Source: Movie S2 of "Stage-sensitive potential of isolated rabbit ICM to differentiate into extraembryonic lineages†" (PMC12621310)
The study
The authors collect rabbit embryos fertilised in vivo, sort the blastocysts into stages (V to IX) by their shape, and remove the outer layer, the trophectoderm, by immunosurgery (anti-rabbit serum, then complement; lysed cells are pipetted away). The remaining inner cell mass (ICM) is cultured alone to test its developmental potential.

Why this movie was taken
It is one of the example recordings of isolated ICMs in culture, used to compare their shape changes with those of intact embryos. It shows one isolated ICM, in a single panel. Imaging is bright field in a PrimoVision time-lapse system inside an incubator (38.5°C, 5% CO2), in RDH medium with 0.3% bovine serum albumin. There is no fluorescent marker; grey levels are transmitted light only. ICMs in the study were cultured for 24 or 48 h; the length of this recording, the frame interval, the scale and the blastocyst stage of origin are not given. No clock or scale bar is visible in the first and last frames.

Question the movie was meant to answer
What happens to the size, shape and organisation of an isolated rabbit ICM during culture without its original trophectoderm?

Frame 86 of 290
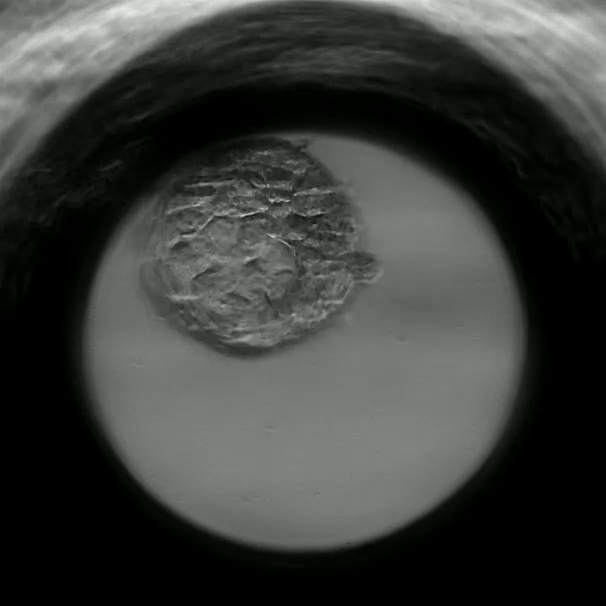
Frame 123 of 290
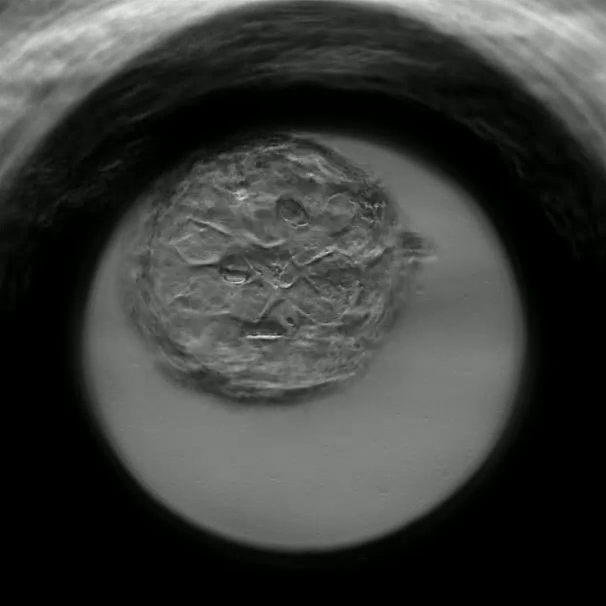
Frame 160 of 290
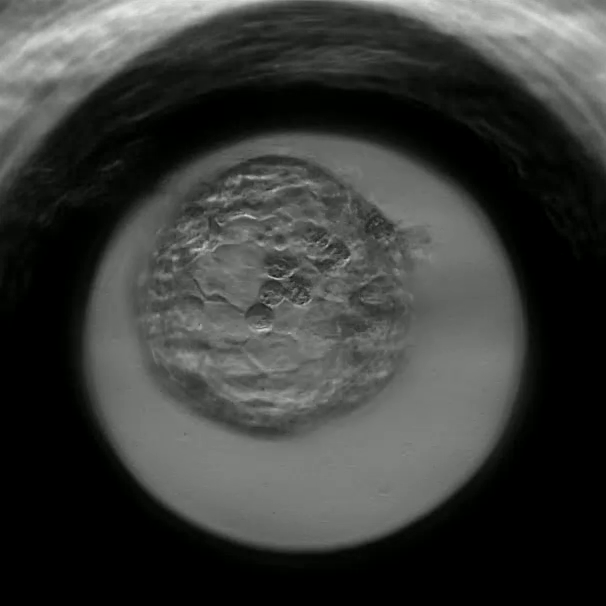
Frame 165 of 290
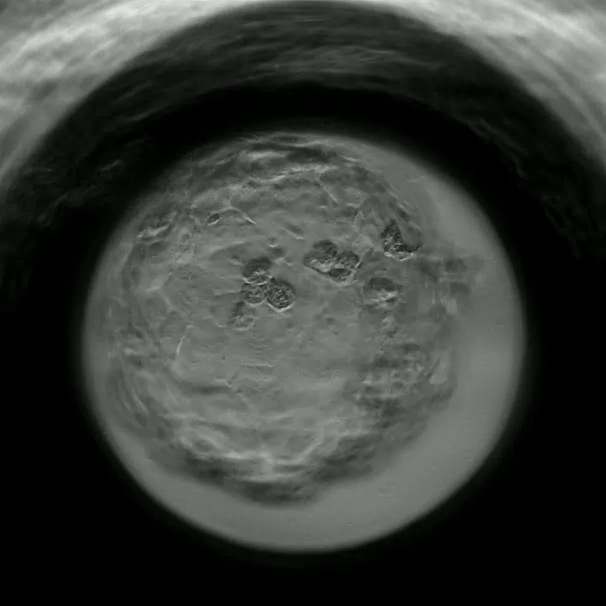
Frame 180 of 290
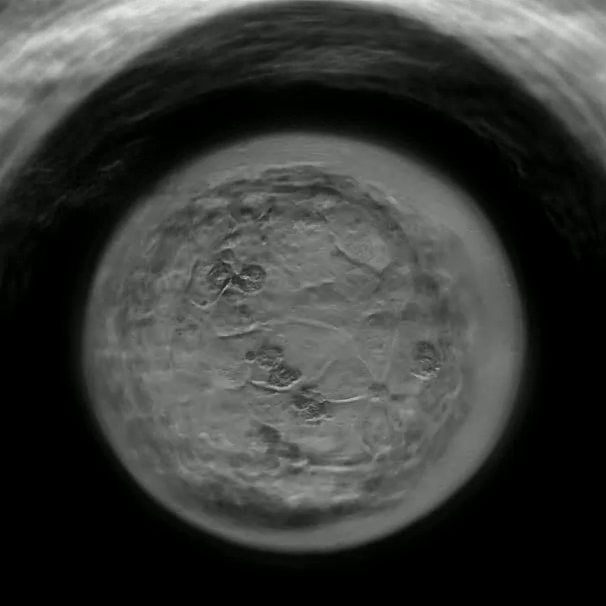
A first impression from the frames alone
An isolated ICM becomes a vesicle with no resolvable new inner mass. Seen: tissue is thicker on one flank around frames 82-114, like a lopsided blastocyst. As the vesicle expands, broad facets and scattered granular bodies dominate the view, and no compact mass is resolved through frame 290. Known: ICMs from early mouse blastocysts can regenerate an outer epithelium around remaining inner cells. Inference: most cells may have joined the wall, the inner mass may have died (granular bodies appear on the same flank), or it may have spread into a flat sheet. Outward conversion that uses up the pluripotent compartment would be a notable limit on regulation. Rotation without an obvious mass passing into view adds weak support, but focus and flattening remain concerns.

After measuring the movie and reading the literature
Rabbit inner cells thin out in rebuilt blastocyst
In one film, a rabbit inner cell mass stripped of its outer layer rebuilds a hollow ball with one thick side; that side thins, and dark granular bodies and later single stretched cells appear on the wall, so no compact inner mass can be seen, although bright field cannot show that the embryo-forming cells are gone.

The question was whether this rabbit inner cell mass (ICM), having rebuilt an outer layer, lost its own inner mass. Three tests that would decide it cannot be run: there are no lineage markers, no death marker and no depth. A fourth, whether the late cells crawl, was run and did not show it. All statements below concern one vesicle.

The first half of the observation holds. At frames 80-83 the cavity has a thin wall on one side and a thick dark crescent on the other, as in an early blastocyst. Sector contrast is then 0.16 and drops to 0.06 by 140-158, though other edges give 0.09-0.12 later. The vesicle becomes nearly transparent and fills the well by about frame 199; no compact mass is visible afterwards.

What the first reader underdescribed is what appears instead. One rounded cell stands at the crescent's border at 109 and about four or five by 127; granular clusters follow by 137-160. From about 218, spindle and fan-shaped cells lie around at least two granular groups. At three of three contractions inspected they stay with the vesicle, so they are not on the dish. Whether they lie inside or outside is untested, and near-constant spacing at 248-256 suggests they largely move with the wall.

The intact embryo in S1 is the key control. Its ICM is plain to about frame 130 (contrast 0.24), but falls to 0.08-0.10 at 140-215, and the paper draws stage IX ICM as a thin layer. A flattened ICM can escape bright field. Against this, stage X shows a disc face-on, which S2 never does. S3 keeps a dense centre, so a thick mass would have been seen.

The source paper uses S2 as its type A example and reports SOX2-positive inner cells in 91% of type A structures. Loss of epiblast is possible but not the default. Bead labelling argues against leftover trophectoderm.

The best reading is that the inner compartment thinned and spread, with some cells probably endoderm-like and some probably dying (about 50%). Rabbit SOX17-positive cells are known to migrate along the inner mural wall, and under FGF4 to become spindle-shaped and dispersed (PMC5675450). The match is in shape only. What is left as new is a possible live view of this in a regenerated vesicle. Outward conversion using up the pluripotent compartment is not demonstrated.

Decisive test: fix filmed type A vesicles at the crescent, granular and spindle stages, and stain SOX2, SOX17, CDX2 and a death marker in 3D.

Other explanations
1. A flat ICM/epiblast patch remains, unresolved or out of focus (compatible with the above; about 65% that some SOX2+ cells persist). For: 91% of type A structures had SOX2+ inside cells; a type A section shows only a thin OCT4-high patch; the paper draws stage IX ICM as a thin layer; S1 loses contrast too. Against: an intact stage X embryo shows a dark disc face-on and none is seen in S2 on the wall in view.
2. Epiblast died, leaving wall plus endoderm-like cells (about 20%). For: granular bodies follow the thinning. Against: death not shown; about 9% baseline without SOX2 inside.
3. Most inner cells joined the wall (about 10% as main cause). For: wall enlarges. Against: discrete cells persist; no insertion seen.
4. Wall made by surviving trophectoderm (about 5%). Against: bead labelling of 37 blastocysts, no labelled cells reported after immunosurgery; Fig S1 shows 3 examples (stages VI-VIII) without label on the isolated ICM. This ICM was not tested.
5. The spread cells are wall cells, or lie on the outer face (about 25%). For: spacings stay nearly fixed; external debris exists. Against: spindle outlines overlie a fainter wall; moving with the vesicle fits either face.

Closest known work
Nearest: PMC5675450 (opened at passages): same species, closely similar medium. SOX17+ cells migrate under mural TE at stage IX in untreated embryos; FGF4 makes them spindle-shaped and dispersed without a coherent ICM; 3 of 9 controls showed little dispersal, 6 of 9 none. What is left as new: similar-looking cells in a vesicle regenerated by an isolated ICM, filmed live, without added FGF4; identity untested.
PMC12621310 (source, opened): same experiment; reports the re-formed ICM by markers, not its late thinning in S2.
PMC10253440 (opened at passages): IVP horse blastocysts have scattered SOX2/GATA6 inner cells. Differs: species, not isolated ICMs.
PMC4013130 (opened at passages): cattle BAD embryos lose epiblast but keep hypoblast and trophoblast. Differs: transgenic, later stage.
PMC8189439 (opened at passages): human ICMs regenerate trophectoderm; PD+A83 converted almost the entire ICM, so outward conversion using up the ICM is known there. Differs: inhibitors, plated explants.
PMC5370188 (opened at passages): mouse ICM keeps TE potential to early blastocyst.

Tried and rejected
Migration test: patch shifts too scattered, and granular groups nearly keep their spacing at 248-256, so active crawling is not claimed. Automatic body counts (7-18): wall edges are counted too. Relative-position tracking through contractions: the mask filled the whole well in many frames (184, 186, 188, 190, 262-280), so the conclusion rests on the images. Diameter after about frame 199: capped by the well. Loss of contrast as loss of inner cells: S1 loses it too. Rotation as evidence for absence: much of the wall was never in focus. Dish-floor cells: they shift with the vesicle.

